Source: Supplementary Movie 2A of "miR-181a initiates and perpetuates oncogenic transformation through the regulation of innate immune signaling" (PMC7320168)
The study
The authors use patient-derived human fallopian tube secretory epithelial cells, immortalized with hTERT, TP53 knockdown and mutant CDK4, and ask what stable overexpression of miR-181a does to growth, nuclear shape, division and genome stability. Controls carry a scrambled microRNA with no known mammalian mRNA targets (pscram-miR).

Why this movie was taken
It is the control recording for a live nuclear-membrane integrity assay. FT237 pscram-miR cells were given a BacMam nucleus-targeted GFP (called SV40-GFP), which marks the nucleus; the authors measure GFP brightness in nucleus and cytoplasm to detect nuclear rupture. This is the single-panel GFP channel (green); a merged version is a separate movie. Leica DMI6000 inverted microscope, one image every 2 min; the printed clock runs from 00:00:00.000 to 00:18:02.716 over 10 frames, read as about 18 min. No scale bar.

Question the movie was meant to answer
Where is the GFP signal in this control cell over time, and does its distribution or the shape of the nucleus change?

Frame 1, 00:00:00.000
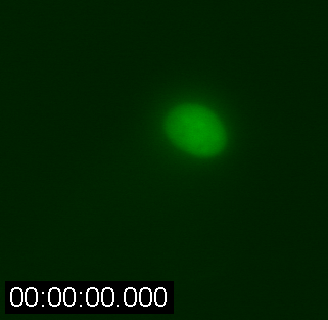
This fallopian tube secretory epithelial cell is holding its GFP reporter inside an intact-looking interphase nucleus. The name SV40-GFP suggests that the protein carries the SV40 nuclear localization signal. In other cells, importins carry such cargo through the nuclear pores and RanGTP releases it inside, so the reporter builds up against its tendency to leak back out. That gradient needs a sealed envelope: two membranes, braced from within by the lamin meshwork and loaded from outside by the cytoskeleton. If the envelope tears, GFP should spill into the cytoplasm within minutes, then return as repair reseals the hole and import resumes. The experiment asks whether miR-181a overexpression weakens this barrier; this scrambled-microRNA cell sets the baseline.

At time zero, GFP fills a smooth, oval nucleus almost evenly, with no bleb, deep fold or detached micronucleus, and drops steeply at the nuclear edge. The reporter is therefore concentrated in the nucleoplasm, and the envelope has not broken down for mitosis. The close halo is probably mostly out-of-focus nuclear light. A much fainter haze reaches farther, only a few percent as bright as the nucleus, and it follows the cell body outlined in the merged recording of this same cell. The cytoplasm therefore probably contributes that light, through a little GFP or autofluorescence. One frame cannot rule out an earlier rupture that has already healed.

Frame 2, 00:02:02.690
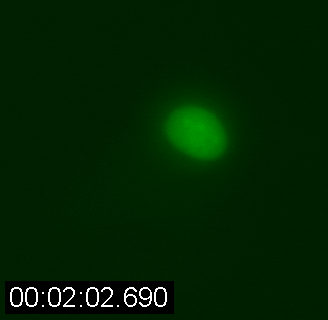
The envelope kept its seal over these two minutes: GFP stays concentrated in the same smooth, oval nucleus, at about the same brightness and with the same steep drop at its edge. No GFP has visibly spread into the surrounding cytoplasm, and no bleb has formed.

The steady level does not mean that the reporter is standing still. Probably importins keep returning the few molecules that leak out through the pores, so import and leak balance. The two-minute gap is still informative. In other cells, GFP released by a rupture spreads through the cytoplasm within seconds to minutes, while re-import usually takes many minutes, so a sizeable tear between these frames should still show. A tiny, quickly sealed one could be missed.

The unchanged outline suggests that lamina stiffness and cytoskeletal load are also in balance, although neither is labelled here.

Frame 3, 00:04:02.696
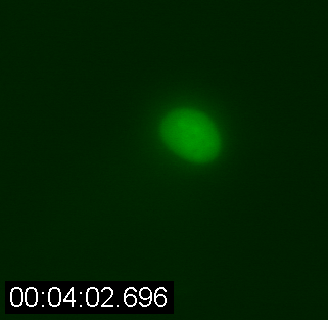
The envelope is still keeping GFP inside, and the nucleus itself has barely moved within the cell. Its brightness, oval outline and size are nearly unchanged, and the cytoplasm has gained no signal. The nucleus shifts in the field by roughly a tenth of its length, but in the merged recording of this cell the neighbouring cell borders shift almost as far in the same direction, so most of that step is movement of the whole view.

The part left over is only about 2% of the nuclear length. If it is real, the cytoskeleton is probably nudging the nucleus: in other adherent cells, actin and microtubule motors pull on it through LINC complexes that span the envelope. The lamina shows no visible bend or tear under that load.

Slightly dimmer and brighter patches inside the nucleus keep the same arrangement as in the earlier frames, so they are real differences in how GFP fills the nucleoplasm. Chromatin density or nucleoli could produce them. The dim patches do not line up with the dark, rounded bodies, probably nucleoli, seen inside the nucleus in transmitted light, so dense chromatin is the likelier guess.

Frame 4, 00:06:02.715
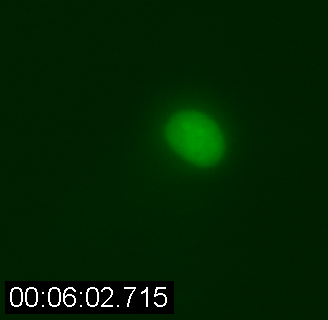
The nucleus is turning slowly while its envelope holds the reporter inside. Its long axis and its internal pattern of brighter and dimmer GFP have both rotated, by about five degrees since the start judging from the pattern. Sideways drift of the view cannot do that, so the nucleus is probably being turned by an uneven pull across its envelope. Actin flow or microtubule motors acting through LINC complexes could supply it, and neither is labelled here.

The nucleus also steps back, opposite to its previous sideways shift, but neighbouring cell borders in the merged recording step with it, so this reversal is movement of the view. Relative to those borders, the nucleus advances by only about 2% of its length, toward a curved row of granules beside it.

GFP remains about as bright in the nucleus, and the surrounding cytoplasm has not brightened, so a substantial leak during this interval is unlikely. No dent or bleb forms. The internal patches persist and turn with the nucleus, which confirms that they belong to its contents.

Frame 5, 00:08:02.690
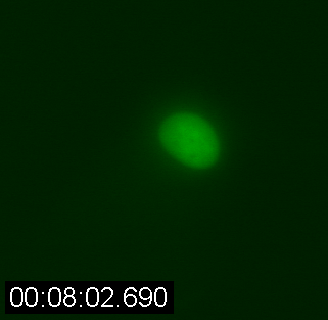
The nucleus is beginning to flatten along one long flank while its envelope still confines the reporter. That flank looks straighter, making the oval a little more egg-shaped. Actin bundles or an organelle pressing from the cytoplasm could do this, with the lamina yielding gently and without a fold or bleb. A tilt of the nucleus is also possible: in the merged recording, the dark bodies inside it have drawn about 7% closer together since the start.

The nucleus shifts by about a tenth of its length, but nearby cell borders make almost the same sideways move, so the displacement is mostly movement of the view. Its own progress within the cell is again about 2–3% of its length, toward the granules, and the slow turn continues.

Nuclear GFP is about as bright as before, and the cytoplasm shows no new signal, so import and retention appear undisturbed at eight minutes. The small dim spot near the centre turns with the nucleus as part of its stable internal pattern. It could be dense chromatin excluding some GFP, and its match to a nucleolus is poor.

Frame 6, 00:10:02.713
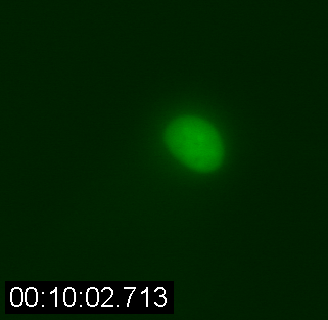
The envelope holds its seal ten minutes in, although the flattened flank persists and the oval tapers toward one end. Nuclear GFP is about as bright as before, its edge remains steep, and the cytoplasm beside the nucleus gains no signal. Persistence makes a mild deformation more likely than a one-frame focus change, although a slow tilt could still contribute. Probably actin bundles or neighbouring organelles press on that side and the lamina bends smoothly under the load. Any such bending has not caused a detectable breach.

The nucleus reverses its sideways step again, together with the surrounding cell borders, so that part is movement of the view. Its own movement is slower but steady: since the start it has travelled about an eighth of its length relative to those borders, toward the row of granules. The granules have moved along with it, as if nucleus and surrounding cytoplasm are being repositioned together. Cytoskeletal pulling is a likely cause, but no motor or filament is labelled.

The turn has reached roughly seven to eight degrees, and the internal GFP pattern turns with it.

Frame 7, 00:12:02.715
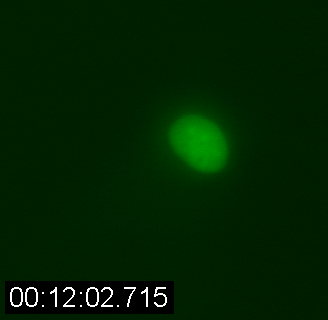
The nucleus appears to be yielding a little further along its flattened flank while the envelope stays sealed. That side is now close to straight, with its outward bulge reduced to about 60% of its starting height. A true hollow is not resolved, so this remains flattening rather than indentation. Actin bundles, microtubules around the centrosome or organelles may press there, with the lamina giving way gradually; tilt could add to the effect.

In mouse fibroblasts, blebs usually form before the nucleus ruptures [PMC13761373]. Here no bleb forms, nuclear GFP does not fall, and the cytoplasm beside the flank does not brighten, so the deformation is not accompanied by detectable leakage. Nuclear GFP is in fact a few percent brighter than at the start. Continued import could do that, but so could a small gain in focus.

The nucleus has almost stopped advancing within the cell: its shift in this interval is shared by the neighbouring cell borders. Whatever was moving it has therefore probably eased or become balanced.

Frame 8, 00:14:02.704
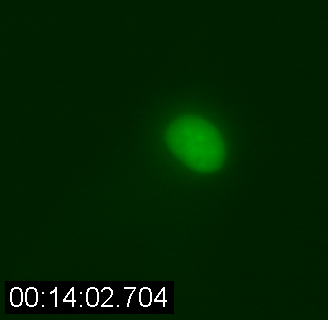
The envelope is holding its seal with the flattening still in place. The flank remains nearly straight and is only marginally flatter than before, so the lamina has probably come close to balancing whatever presses on it. Persistence makes a passing focus change less likely, although a stable tilt remains possible.

Nuclear GFP is as bright as two minutes ago, and no bleb has formed. The very faint, broad haze along the cell body has been there since the first frame and has not brightened. It could be autofluorescence, scattered light or a small steady pool of cytoplasmic GFP, but a fresh leak should make it rise while the nucleus dims.

The nucleus shifted by about a twentieth of its length, almost all of it shared with neighbouring cell borders in the merged recording. It is therefore now nearly still within the cell, and the turn shows no clear progress in this interval either.

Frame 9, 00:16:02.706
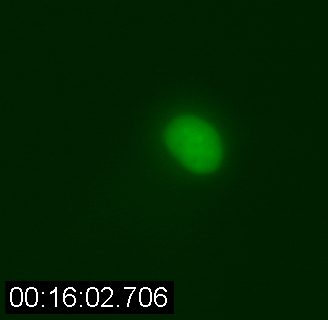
The envelope remains sealed at sixteen minutes, and the flattened flank persists. It has not rounded up again: its edge is as straight as before, within what can be resolved, so the lamina shows no sign of springing back. A load that stays in place would explain this, as would a stable tilt or a deformation that recovers slowly.

Nuclear GFP is about as bright as before, with no bleb. The faint haze along the cell body persists at an unchanged level, whereas a fresh rupture should brighten the cytoplasm as the nucleus dims. In the miR-181a recording from the same study, a lobed nucleus with a bleb loses more than half of its nuclear GFP signal between two frames as its cytoplasm fills, so an event of that size would be obvious here. Import and retention therefore still appear balanced.

The nucleus shifted by less than a twentieth of its length, mostly together with the neighbouring cell borders, so it stays almost parked within the cell.

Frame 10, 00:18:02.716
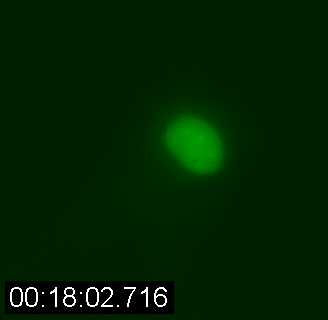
The envelope ends the recording still sealed, and this interval brought almost no change: nuclear GFP is about as bright, no bleb has formed, and the faint haze along the cell body has not strengthened. The flattened flank stays nearly straight, so the lamina has probably settled against a steady load rather than springing back.

The nucleus and the neighbouring cell borders are both almost still. Over the whole recording, the nucleus advanced about 15% of its length relative to those borders, mostly in the first ten minutes, and turned by roughly ten to fifteen degrees. The force behind that repositioning has probably eased or become balanced. The tiny dim spot near the narrower end belongs to an internal GFP pattern that kept its arrangement as the nucleus turned. Dense chromatin is a likely cause; it does not sit squarely on any of the probable nucleoli seen in transmitted light.

Over eighteen minutes, this control cell therefore kept its reporter nuclear while its nucleus moved slightly, turned and flattened mildly on one side. No rupture is detectable, but one cell watched briefly cannot show how often control nuclei rupture, and small tears sealed between frames could be missed.

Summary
A fallopian tube secretory cell keeps this GFP reporter nuclear probably by importing it through the pores as fast as it leaks out, behind an envelope braced by the lamina. Import, lamina and cytoskeleton are unlabelled here, so the mechanism comes from other work.

From 0 to 18 min the nucleus stayed in interphase and held its GFP, with a steep edge and no bleb or micronucleus. Nuclear brightness rose by only about 5%, which continued import or slightly better focus could explain. The back-and-forth sideways steps were movement of the whole view, because neighbouring cell borders in the merged recording of this cell made them too. Relative to those borders, the nucleus advanced about 15% of its length, mostly in the first 10 min, together with granules beside it, then nearly stopped. It also turned by roughly 10–15 degrees, and its stable internal GFP pattern turned with it. One flank flattened gradually from about 6–8 min and stayed nearly straight to the end, without a resolved hollow. The envelope therefore tolerated small movements and mild deformation without detectable leakage.

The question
GFP is in the nucleus in all ten frames, from 0 to 18 min, and its distribution does not detectably shift toward the cytoplasm. No frame shows the nucleus dimming while the cytoplasm brightens. The miR-181a recording from the same study shows what that looks like: nuclear GFP signal falls by about 60% between two frames as the cytoplasm fills, then recovers slowly. The control nucleus stays a smooth oval of nearly constant area; it becomes slightly more egg-shaped, with the bulge of one flank reduced to roughly half by the end (compare 0 and 4 min with 12–18 min), though tilt or focus may contribute.

The movie answers clearly for reporter location in this cell, and partly for shape. It cannot exclude tiny tears sealed between frames, give a rupture rate for control cells, or establish an effect of miR-181a.

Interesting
1. The nucleus turns and advances within the cell. Uneven motor or actin pulling through LINC complexes could do this. In glioma cells, dynein or actomyosin drives nuclear movement, depending on the cell line [PMC3972233]. High confidence in the turn, moderate in the small advance, low in the cause. Test: track the internal pattern against a fixed fiducial, then disrupt LINC complexes, dynein or myosin.

2. One flank flattens without leakage. Actin bundles, the centrosome region or organelles may press there while the lamina bends. Moderate confidence in mild flattening, low in true indentation, since a tilt could contribute. Test: image lamin and actin in 3D, then depolymerize actin and see whether the flank rounds up.

3. A faint, broad haze follows the cell body from time zero at a steady level, a few percent of nuclear brightness. It could be a small cytoplasmic GFP pool, meaning retention is incomplete, or autofluorescence. High confidence that it is present and steady, low in its source. Test: image untransduced cells for background, then photobleach the haze and watch for recovery with and without import blocked.

